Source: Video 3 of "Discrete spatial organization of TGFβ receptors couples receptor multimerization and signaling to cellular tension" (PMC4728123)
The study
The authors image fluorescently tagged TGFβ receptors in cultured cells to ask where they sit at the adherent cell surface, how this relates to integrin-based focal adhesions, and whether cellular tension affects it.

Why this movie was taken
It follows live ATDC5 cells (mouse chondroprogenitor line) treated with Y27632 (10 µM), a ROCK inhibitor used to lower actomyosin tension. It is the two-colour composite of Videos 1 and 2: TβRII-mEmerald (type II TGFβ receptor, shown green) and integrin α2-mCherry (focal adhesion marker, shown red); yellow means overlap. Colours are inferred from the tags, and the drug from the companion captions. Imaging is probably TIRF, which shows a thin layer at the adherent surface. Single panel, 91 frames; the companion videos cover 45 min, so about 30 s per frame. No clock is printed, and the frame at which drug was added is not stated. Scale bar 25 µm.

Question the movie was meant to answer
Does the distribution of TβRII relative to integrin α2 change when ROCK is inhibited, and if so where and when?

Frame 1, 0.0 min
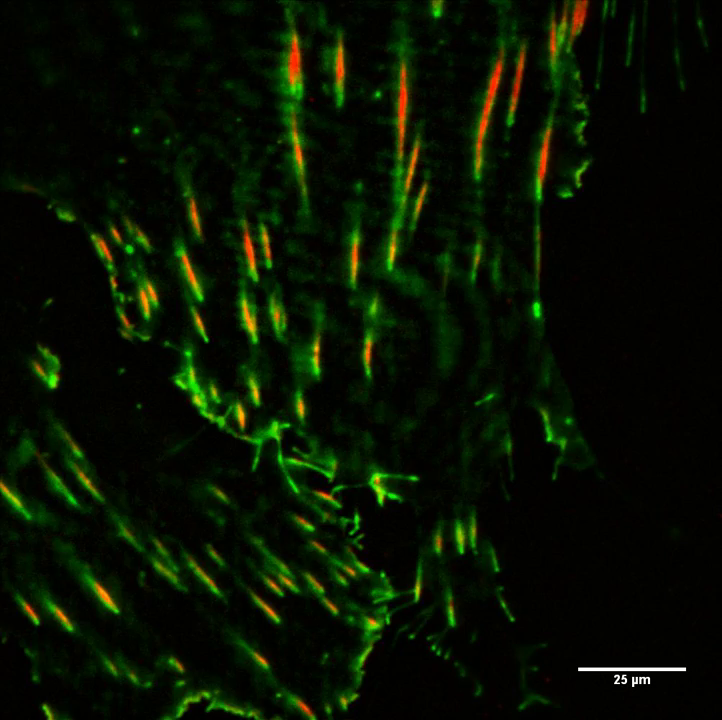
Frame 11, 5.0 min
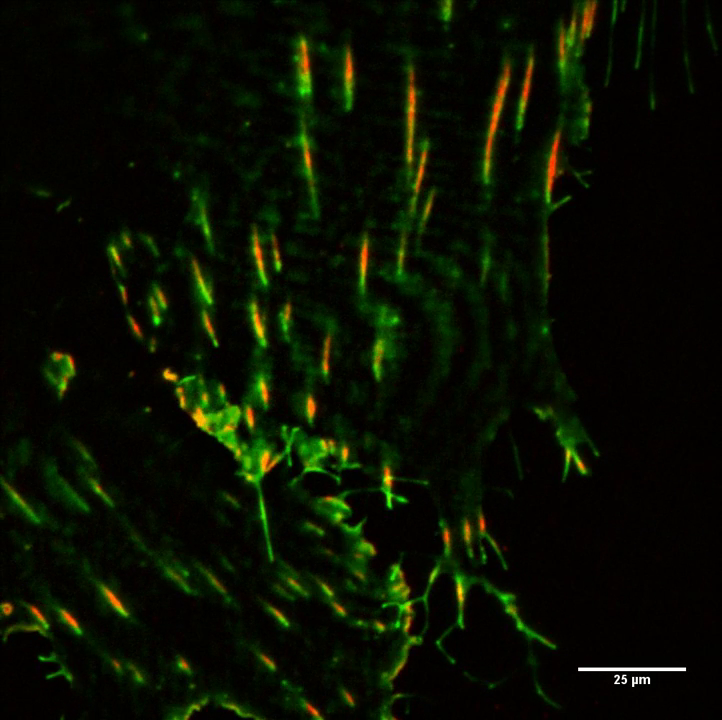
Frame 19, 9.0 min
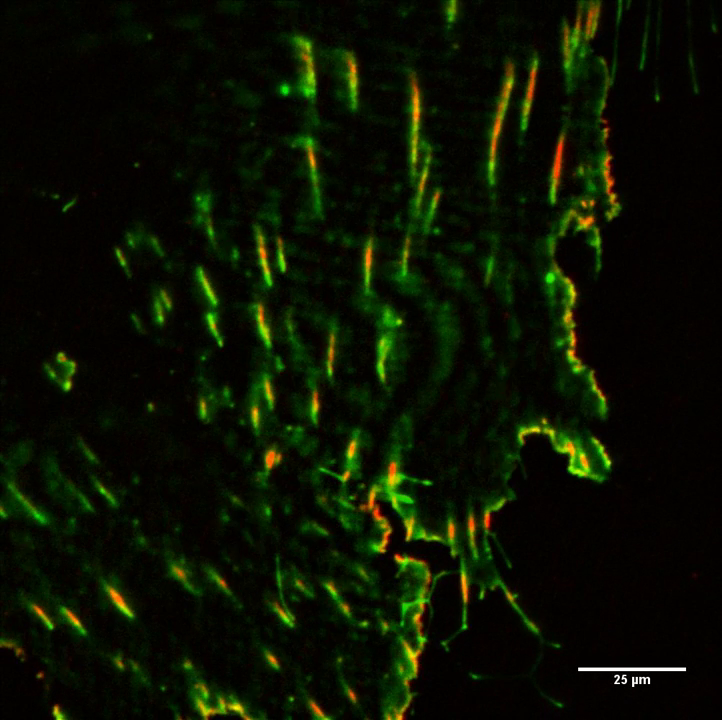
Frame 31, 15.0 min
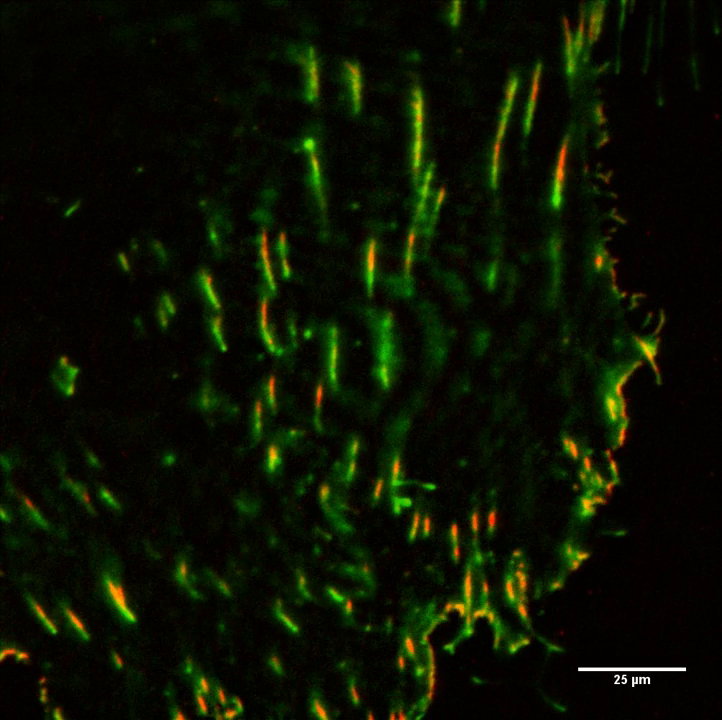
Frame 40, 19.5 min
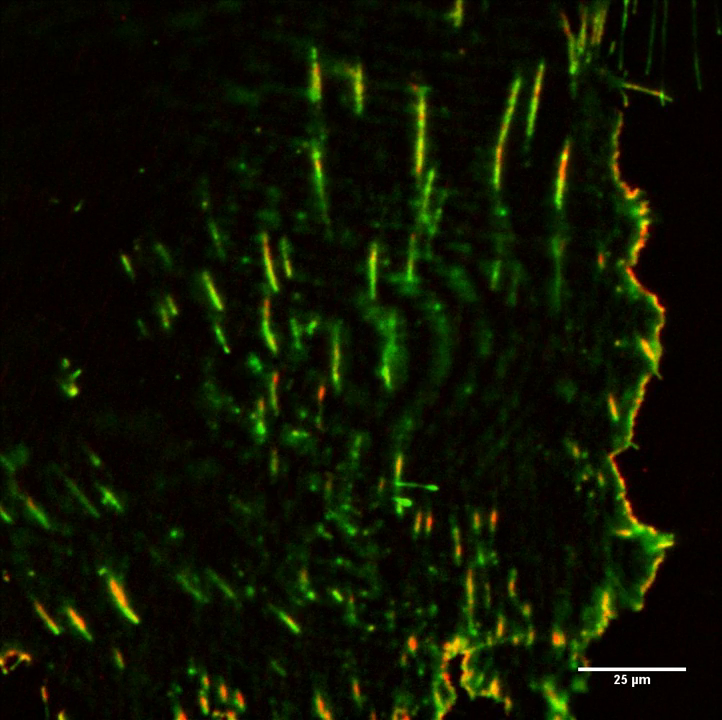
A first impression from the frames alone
Tail adhesions become more integrin-rich while other adhesions lose integrin. Seen: in the close-ups these streaks start with strong TβRII and modest integrin. By about 5 min, and more so by 10 to 12.5 min, they are integrin-dominated; integrin-rich segments also stand out on the thin processes. This runs opposite to the long and body adhesions at the same times, and notes 0 to 3 did not describe it. The streaks fade later, from about 19 to 24 min. Inference: load may shift to the few attachments at a narrow tail, or fresh collagen engagement may recruit α2 while receptor is displaced. It suggests the receptor-to-integrin ratio depends on each adhesion's own state, not on the drug alone.

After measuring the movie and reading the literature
Sliding tail adhesions gain integrin while others lose it
In one cell treated with a drug that relaxes cells, four attachments at a narrow tail slid 4–7 µm inward and gained about 1.7- to 3-fold more integrin while most other attachments lost it, and in two of the four the TGFβ receptor signal fell by about half.

What could not be tested comes first. This is one tail of one cell, with no untreated tail, no force or actin signal, and no stated time of drug addition. The companion movies are the same field. Cause is therefore open.

Relaxing a cell with a ROCK inhibitor usually dissolves focal adhesions. The source paper adds that TβRII, normally kept out of adhesions, then merges with integrin α2. Much of this movie agrees: 49 of 69 tracked adhesions lost over a fifth of their integrin by 9-12.5 min, and in long adhesions receptor rose as integrin fell. Adhesions of the lower cell stayed near their starting level until later.

The tail does the reverse, as the first reader saw. All four described adhesions gained integrin: the three parallel streaks about 1.8-fold in median, the one on the thin process over threefold. Saturation makes these lower bounds. Receptor signal fell by about half in only two, was flat in one and rose briefly in the fourth. Another adhesion in the tail area lost both signals. Gain at the tail and loss in the body start within a minute or two of each other; the streaks fade by about 20 min. Stable width, stable channel offset and opposite channel changes exclude focus or registration.

The new element is motion. After drift removal the four adhesions slide 4-7 µm toward the cell body, mostly in the first six to nine minutes. In three, integrin leaves its starting place as the moving peak brightens. Across the field, 5 of 7 adhesions sliding over 3.5 µm gained integrin, against 1 of 62 others, though that cut-off was chosen afterwards. Receptor lags behind integrin in three of four, but one stationary body adhesion shows a similar lag, and pixel correlation falls in only two tail adhesions. Outside the tail, small displacements do not predict integrin at all.

The best account is sliding of existing tail adhesions with integrin build-up, part of the receptor staying behind. Load shift to the remaining anchors is a live rival and could act together with it. Collagen recruitment is untested and receives little support.

Adhesion sliding at steady and retracting edges, and location-dependent responses to Y-27632, are known from papers opened here. What remains new is narrow: a few tail adhesions gain α2 as they slide under the drug, and two of them separate from TβRII, opposite to the paper's average. Tails with and without drug, imaged with a tension sensor, would decide.

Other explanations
1. Load shift to the few tail anchors (first reader): about 22%. For: tail gain and body loss start within a minute or two (frames 4-8). Against: no force measure; the anchors slide rather than hold; gaining sliders are also found away from the tail. Can coexist with sliding.
2. Edge or protrusion effect of ROCK inhibition bringing integrin to the periphery: about 12%. For: new edges become integrin-rich from about 5 min. Against: gain begins at 2-3 min in old adhesions, before the lamella reaches them at 13-19 min.
3. Fresh collagen engagement recruiting α2 while displacing receptor: about 5%. Against: no new contact area at onset; TβRII falls in only 2 of 4. Ligand binding was not measured.
4. Focus, bleaching, display or registration: about 1%. Against: checks and opposite channel changes.

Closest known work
Nearest opened: PMC3767655 (passages). Y-27632 live imaging: central and peripheral adhesions respond differently, existing ones of both classes decline, new drug-insensitive peripheral ones form. Same: location-dependent response. Different: no passage shows existing adhesions gaining integrin, and no TGFβ receptor.
PMC4766498 (passages): centripetal sliding at steady and retracting edges; Y-27632 dissolves adhesions. Different: no integrin or TβRII signal, no gain under drug.
PMC8007706 (passages): inward-sliding mutant β3-integrin adhesions linked to actin flow. Different: no drug or TβRII in passages read.
Ballestrem et al. 2001 (rear-sliding adhesions) is a lead only; not opened.
Left as new: existing tail adhesions that slide and gain α2 integrin while most others lose it, with TβRII falling in two of them.

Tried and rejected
That receptor is lost from all tail adhesions: rejected, 2 of 4. That receptor lag is unique to the tail: rejected, one body control shows it. That any displacement predicts integrin gain: rejected as a rank correlation outside the tail; only the long sliders differ (5 of 7 against 1 of 62, post hoc cut-off). That every other adhesion loses integrin: rejected, lower-cell adhesions near 1.0 at 9-12.5 min. Focus, blur and channel shift: rejected. Video 1 as an independent repeat: rejected, same field with different drift registration. Searches for TGFβ receptor on retracting tails, and for drug-treated sliding with integrin gain, found no match.

